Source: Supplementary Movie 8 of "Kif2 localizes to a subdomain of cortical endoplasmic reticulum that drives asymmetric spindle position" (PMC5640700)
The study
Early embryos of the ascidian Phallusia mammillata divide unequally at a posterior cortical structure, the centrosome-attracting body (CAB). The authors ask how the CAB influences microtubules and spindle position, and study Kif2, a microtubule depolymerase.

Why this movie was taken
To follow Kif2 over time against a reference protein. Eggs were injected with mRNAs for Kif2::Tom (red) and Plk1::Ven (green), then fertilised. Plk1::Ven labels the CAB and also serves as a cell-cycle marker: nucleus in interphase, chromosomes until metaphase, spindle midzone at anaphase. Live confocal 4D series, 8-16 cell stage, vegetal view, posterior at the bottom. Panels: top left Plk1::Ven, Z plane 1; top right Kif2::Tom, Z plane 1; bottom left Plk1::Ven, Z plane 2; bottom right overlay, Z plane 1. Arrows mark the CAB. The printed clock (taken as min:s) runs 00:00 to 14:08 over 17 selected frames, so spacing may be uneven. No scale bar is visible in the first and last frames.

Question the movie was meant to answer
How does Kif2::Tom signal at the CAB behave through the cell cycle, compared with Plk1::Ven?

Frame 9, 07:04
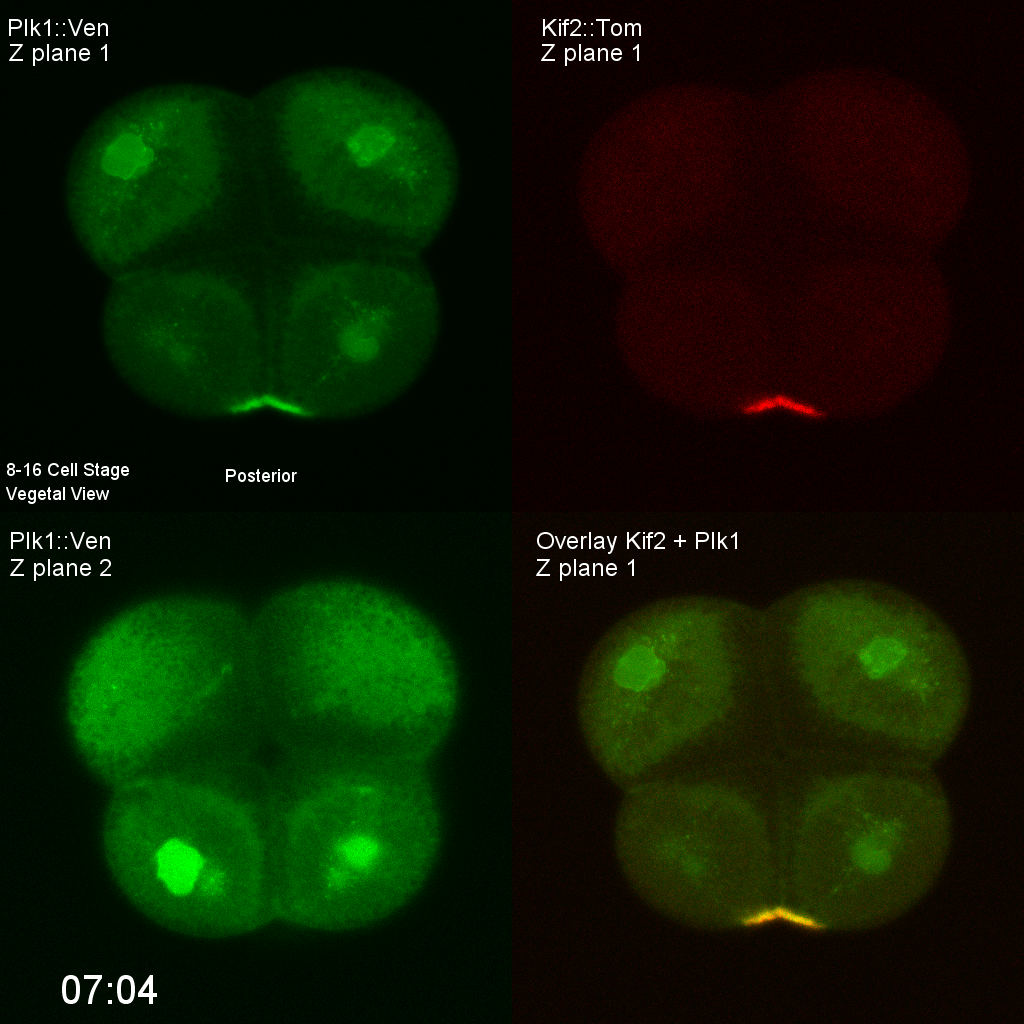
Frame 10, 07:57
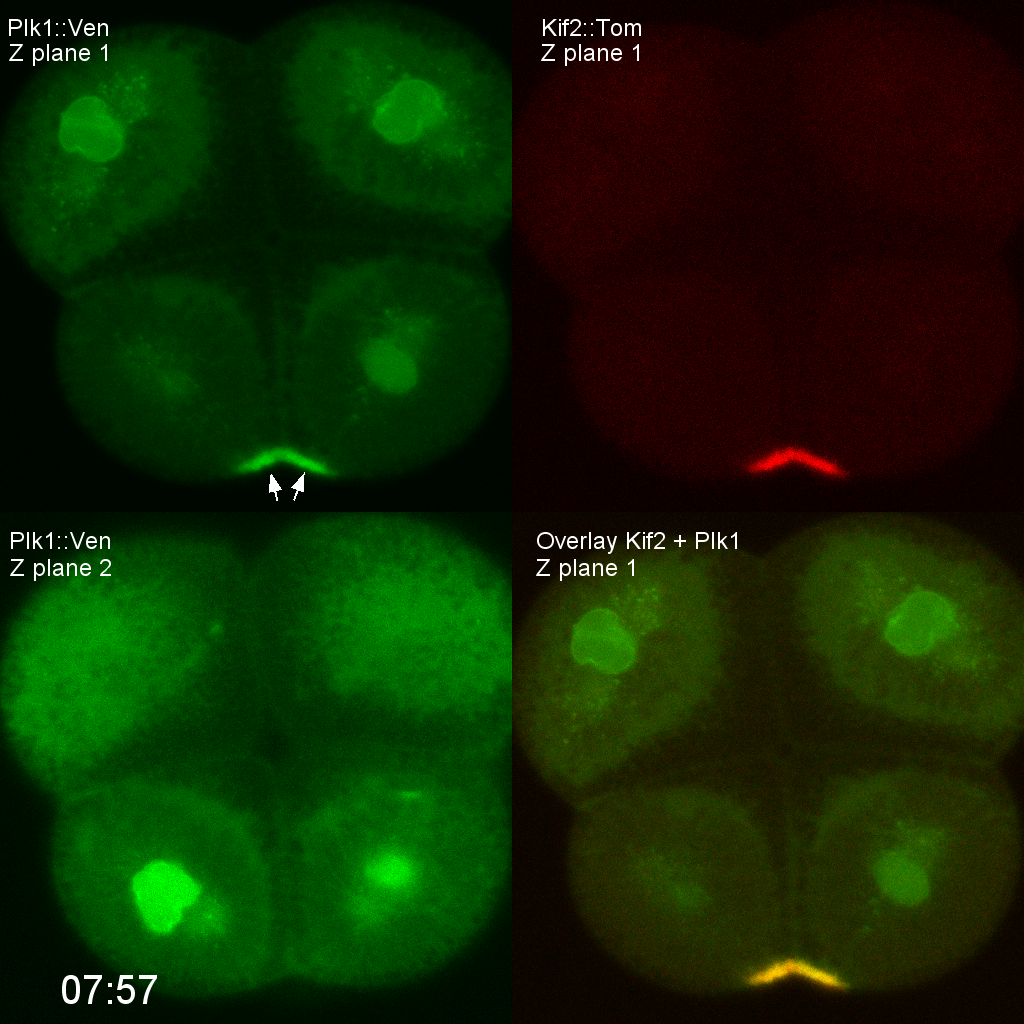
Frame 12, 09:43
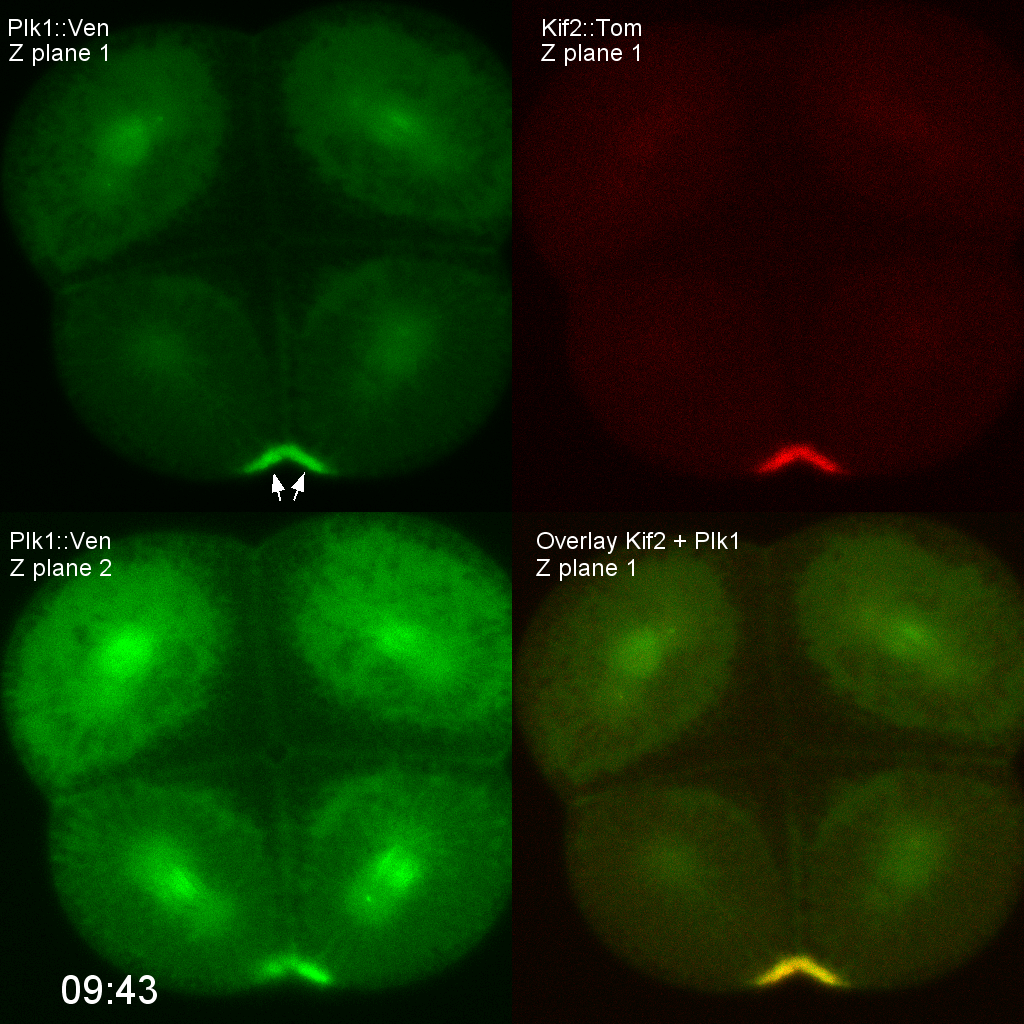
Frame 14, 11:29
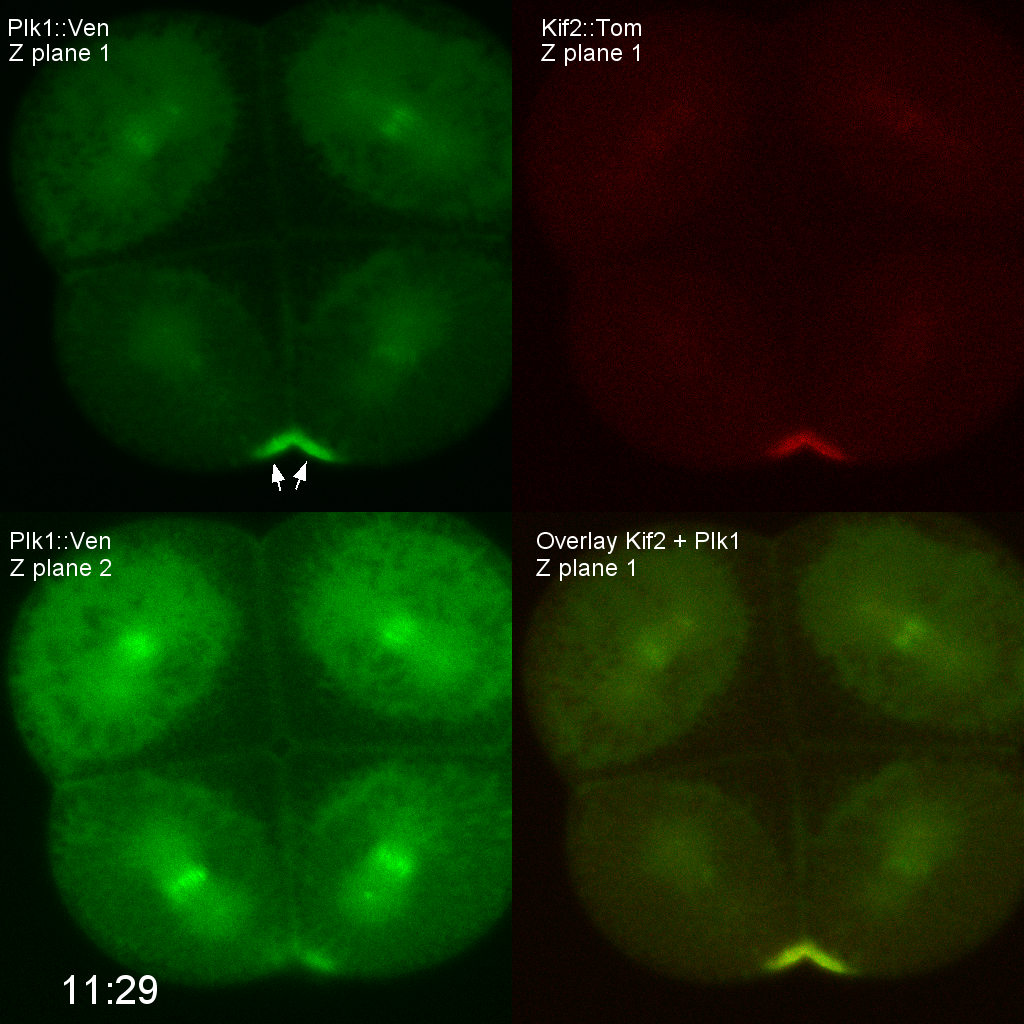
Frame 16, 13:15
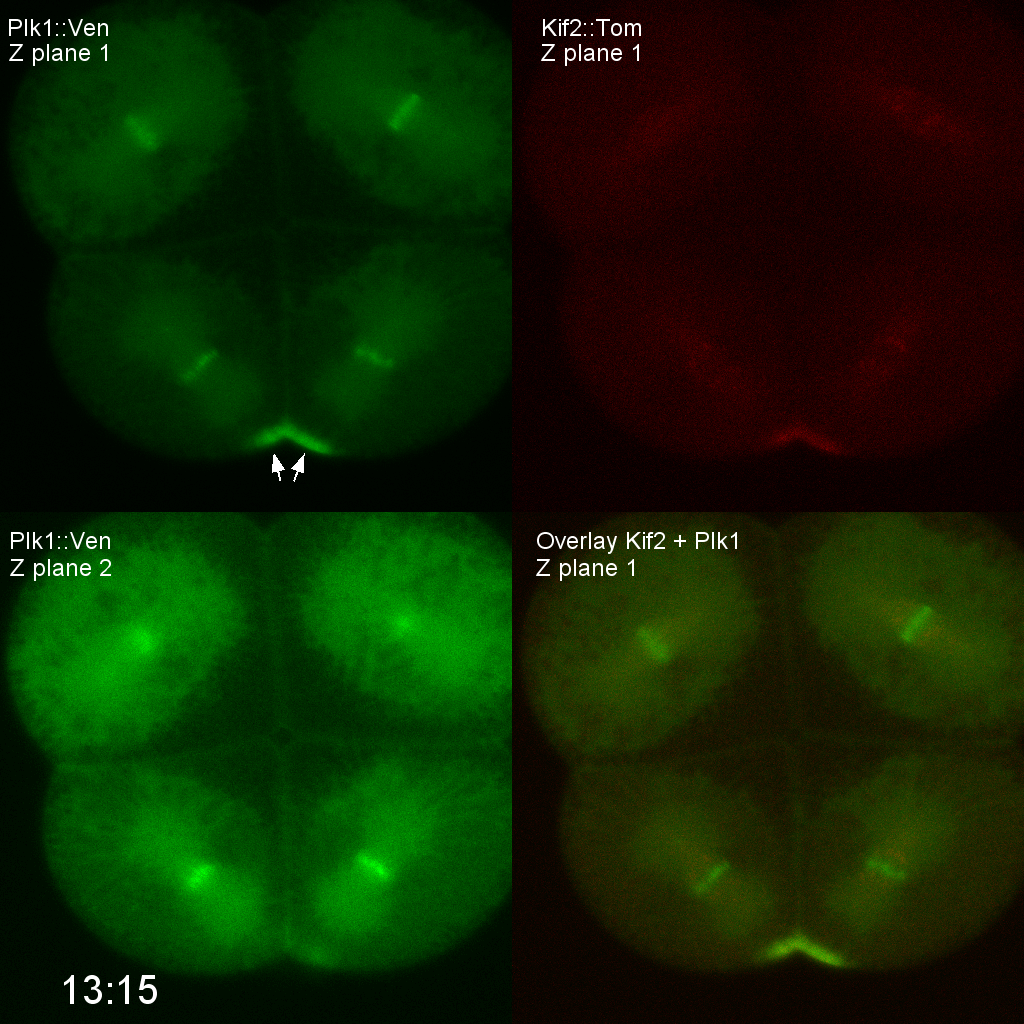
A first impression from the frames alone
Kif2 starts leaving the CAB around nuclear envelope breakdown while Plk1 stays. Seen: both proteins mark the same strip through interphase and prophase; after the B4.1 nuclear borders are lost (08:50), Kif2::Tom falls stepwise to a thin remnant by 13:15, while most Plk1::Ven stays and the overlay shifts toward Plk1. Cytoplasmic Kif2 holds steady and spindle Kif2 rises, arguing against bleaching. Selective loss starting before anaphase suggests that a mitotic entry signal, rather than anaphase onset, releases Kif2, and that the structure itself persists. Inference: kinase-driven loss of affinity, with co-resident Plk1 as one candidate. It is the behaviour the movie was made to test, so the timing and selectivity are the noteworthy part.

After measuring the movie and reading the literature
Kif2 leaves the cortex as mitosis begins
In the two germline-forming cells of one 8-cell sea-squirt embryo, the microtubule-shortening protein Kif2 starts to leave a cortical patch around the time the nuclear envelope breaks down, ahead of its neighbour Plk1, as the source paper already reports and plots.

The decisive missing test comes first. Kif2 is shown in one plane only, so a full-stack total cannot be made, and nothing here perturbs a kinase.

The centrosome-attracting body (CAB) is the posterior cortical patch that draws the spindle off-centre in ascidian B4.1 cells. Kif2, which shortens microtubules, sits there before mitosis. Does it leave selectively as mitosis starts?

In 2 of 2 CABs of this one embryo, yes. Both B4.1 nuclei have an edge at 07:57 and none at 08:50. In a box following the CAB, Kif2 relative to 07:57 is 93% at 08:50, 82% at 09:43, 66% at 10:36, 38% at 11:29 and 12% at 13:15; Plk1 is still 96% at 10:36. The red peak is clipped through 10:36, but dimmer parts of the strip show the same falling ratio. Cytoplasmic Kif2 drops 6%. A sharp plane-1 midzone in B4.1 appears at about 12:22, so loss begins before clear anaphase.

Several measurements cut against the reader. Plk1 does not mostly stay: it is 49% at 13:15 and 29% at 14:08. The CAB shifts in depth, since plane-2 Plk1 doubles between 07:57 and 09:43 and then falls. The clean selective window is therefore about 08:50-10:36, extending less cleanly to 11:29. The steepest Kif2 step is 10:36-11:29, so a later acceleration is possible. The ratio may drift down before breakdown, though early frames are unreliable. CAB Kif2 bleaches under fast imaging elsewhere, and steady cytoplasm is imperfect evidence against that; the rise until breakdown in this series is better evidence.

Of four other movies, one repeats the Kif2 loss: Movie 7, to 23% by about 04:48 while cytoplasm falls to 61%. It lacks Plk1 and starts after breakdown, so selectivity and onset are not repeated.

The result is the paper's own. Text and Fig. 3a give onset at 42 s (n=9) and plot both proteins and their ratio at the 16-cell stage (n=6); fixed embryos lose endogenous Kif2 while PEM1 and aPKC remain, and photoconverted Kif2 reaches chromosomes. The legend names 8:50 and 10:36.

The cause is untested. Timing favours a mitotic-entry signal for onset but cannot separate Cdk1, Aurora, Plk1 or nuclear-content release. Frog kif2a is regulated by importin alpha, and aPKC inhibition left release unchanged. Co-residence of Plk1 alone explains nothing, because both share the CAB before release. Conclusion: real, already reported, with an untested mechanism attached.

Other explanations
For the fall in signal:
- Bleaching: about 2% as main cause. For: CAB Kif2 dims under fast imaging in Movies 10 and 11, and Movie 7 cytoplasm loses 39%. Against: in this series CAB Kif2 rises until breakdown and cytoplasm loses 6%; fixed embryos lose endogenous Kif2.
- Depth shift: about 4% for the selective early loss. For: plane 2 shows the CAB moving in depth. Against: Plk1 in the same plane-1 pixels is flat to 10:36. About 50% as a contributor to the joint fall after 11:29.
- Saturation: excluded as cause.
- Local degradation: about 10% as main route; Kif2::Dendra shows some protein leaves intact, but totals were not balanced.
For the trigger, all untested at the CAB:
- Cdk1/Aurora entry signal: about 50%.
- Plk1: about 15%.
- Nuclear-content or importin release: about 15%; frog kif2a is inhibited by importin alpha.
- Spindle/chromosome sink: about 10%. Interior red highlights rise only from 9 to 14 grey levels by 12:22, then to 37 by 14:08, mostly after the loss.
- Other: about 10%.

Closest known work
PMC5640700 (source, opened): nearest; same movie, proteins, timing and selectivity. Left as new: only the kinase idea, untested.
PMC3576809 (opened): frog kif2a inhibited by importin alpha; notes that Aurora and Polo phosphorylation of kif2a modulates its activity. Differs: spindle size, no cortex.
PMC2671931 (tried, not in the open collection): by title, Plk1 and Aurora A regulate Kif2a activity and localization; not read.
PMC4513279 (opened): Plk1 phosphorylates the relative MCAK at Ser715 and alters its microtubule binding; HeLa cells.
PMC5783611 (opened): fly Miranda displaced from the cortex before breakdown by aPKC; similar logic, different protein.
PMC8691831 (opened) and PMC3447887 (opened): ascidian unequal division and Aurora; no Kif2 release in passages read.

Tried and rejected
Saturation as cause: rejected. Red/green misregistration: best shift 0-3 pixels, too small to explain the fall. One CAB only: rejected, left and right agree. A thresholded mask shrinks as Plk1 dims, so a fixed-size moving box was used. Spindle Kif2 rise as proof against bleaching: weak, most of the rise follows the loss. Movie 7 clipped-pixel counts were not used because lettering contributes. Depth shift is not rejected for the late joint fall.

